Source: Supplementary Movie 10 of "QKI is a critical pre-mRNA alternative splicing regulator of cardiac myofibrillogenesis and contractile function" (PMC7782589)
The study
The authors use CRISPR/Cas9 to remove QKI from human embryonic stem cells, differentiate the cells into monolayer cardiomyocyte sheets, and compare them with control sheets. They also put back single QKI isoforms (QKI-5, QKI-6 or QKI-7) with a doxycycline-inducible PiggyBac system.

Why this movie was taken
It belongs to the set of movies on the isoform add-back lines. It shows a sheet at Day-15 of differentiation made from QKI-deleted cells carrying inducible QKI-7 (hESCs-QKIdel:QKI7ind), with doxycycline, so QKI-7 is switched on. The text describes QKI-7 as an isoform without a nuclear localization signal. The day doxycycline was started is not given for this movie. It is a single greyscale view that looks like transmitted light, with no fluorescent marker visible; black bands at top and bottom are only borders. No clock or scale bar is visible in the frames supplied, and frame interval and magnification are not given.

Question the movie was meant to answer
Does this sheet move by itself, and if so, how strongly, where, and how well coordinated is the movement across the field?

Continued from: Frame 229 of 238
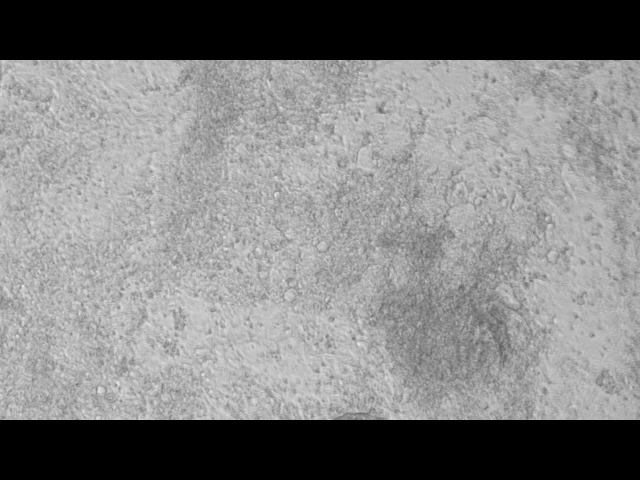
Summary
A cardiomyocyte sheet beats when pacing cells depolarise, gap junctions spread the impulse, calcium rises, and myosin shortens sarcomeres whose force crosses adherens junctions. These cells lack native QKI and have only induced QKI-7, so their movement tests whether that isoform can support this chain.

The sheet beats three times, weakly and slowly. Contractions start at about frames 29, 99 and 178, hold for roughly 20 to 25 frames, and end by about frames 61, 133 and 217, with still pauses between. Each begins on the outer side of the long dense ridge, where cells first shift toward the edge of the field. Cells then converge on the ridge, on a focus beyond the flat clearing, on the smaller cluster and on the large patch, while the clearing and the thin layer outside the ridge are stretched. The patch releases first, about nine frames before the ridge, and everything then recoils to its starting place. Sarcomeres, voltage and calcium were not visible.

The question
The sheet moves by itself. Strength: the movement is small. Most cells shift by about a tenth of a rounded cell's width or less, and local shortening reaches about 3 to 4 per cent in area at the ridge and about 1 per cent in the large patch. Measured the same way, a typical place moved about seven to nine times further in the paper's control day-15 sheet and in its QKI-5 add-back sheet with doxycycline, and those sheets beat more than twice as often, provided that magnification and frame rate match. The QKI-6 sheet moved about twice as far as this one, and the QKI-5 line without doxycycline about half as far.

Where: the ridge, the granular layers on both sides of it and the focus beyond the clearing move most; the thin area beyond the large patch hardly moves.

Coordination: partial. Each active region contracts once per beat and none contracts alone in the pauses (frames 61 to 92 and 133 to 162), so the regions share a rhythm. Within a beat they are staggered: the patch moves four to six frames after the cells beyond the ridge and relaxes early, and the outer layer reverses direction mid-beat. The order repeats in all three beats.

The movie answers the question about movement. It does not show what QKI-7 contributes, because no QKI-7 line without doxycycline was available to compare, and one field is not a sample.

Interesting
First, the patch relaxes before the ridge in every beat (frames 46, 117 and 195 against 55, 127 and 204). I am confident of the order. Its myocytes may have shorter calcium transients, or the stronger ridge may stretch the patch back out. Calcium imaging alongside motion tracking would separate these, and cutting the tissue between ridge and patch would test the mechanical explanation.

Second, each beat starts on the same side, with cells moving outward. The pacing source probably lies outside the view or at its edge, but contraction can start at several sites even when the electrical wave travels one way (PMC7511828). Voltage or calcium mapping over a wider field would locate it.

Third, force is weak although beats are shared. In other work, QKI loss mis-splices sarcomere and calcium-handling genes and disrupts sarcomeres in adult mouse heart (PMC10202634), and QKI-null human cells differentiate less efficiently toward cardiomyocytes (PMC9122611). Weak force could therefore come from poor sarcomeres, poor calcium release or too few cardiomyocytes. Overexpressed QKI-7 can partly enter the nucleus and affect splicing in epithelial cells (PMC10881146), so some rescue is possible. Sarcomere and troponin T staining, splicing assays and matched sheets with and without doxycycline would test this.

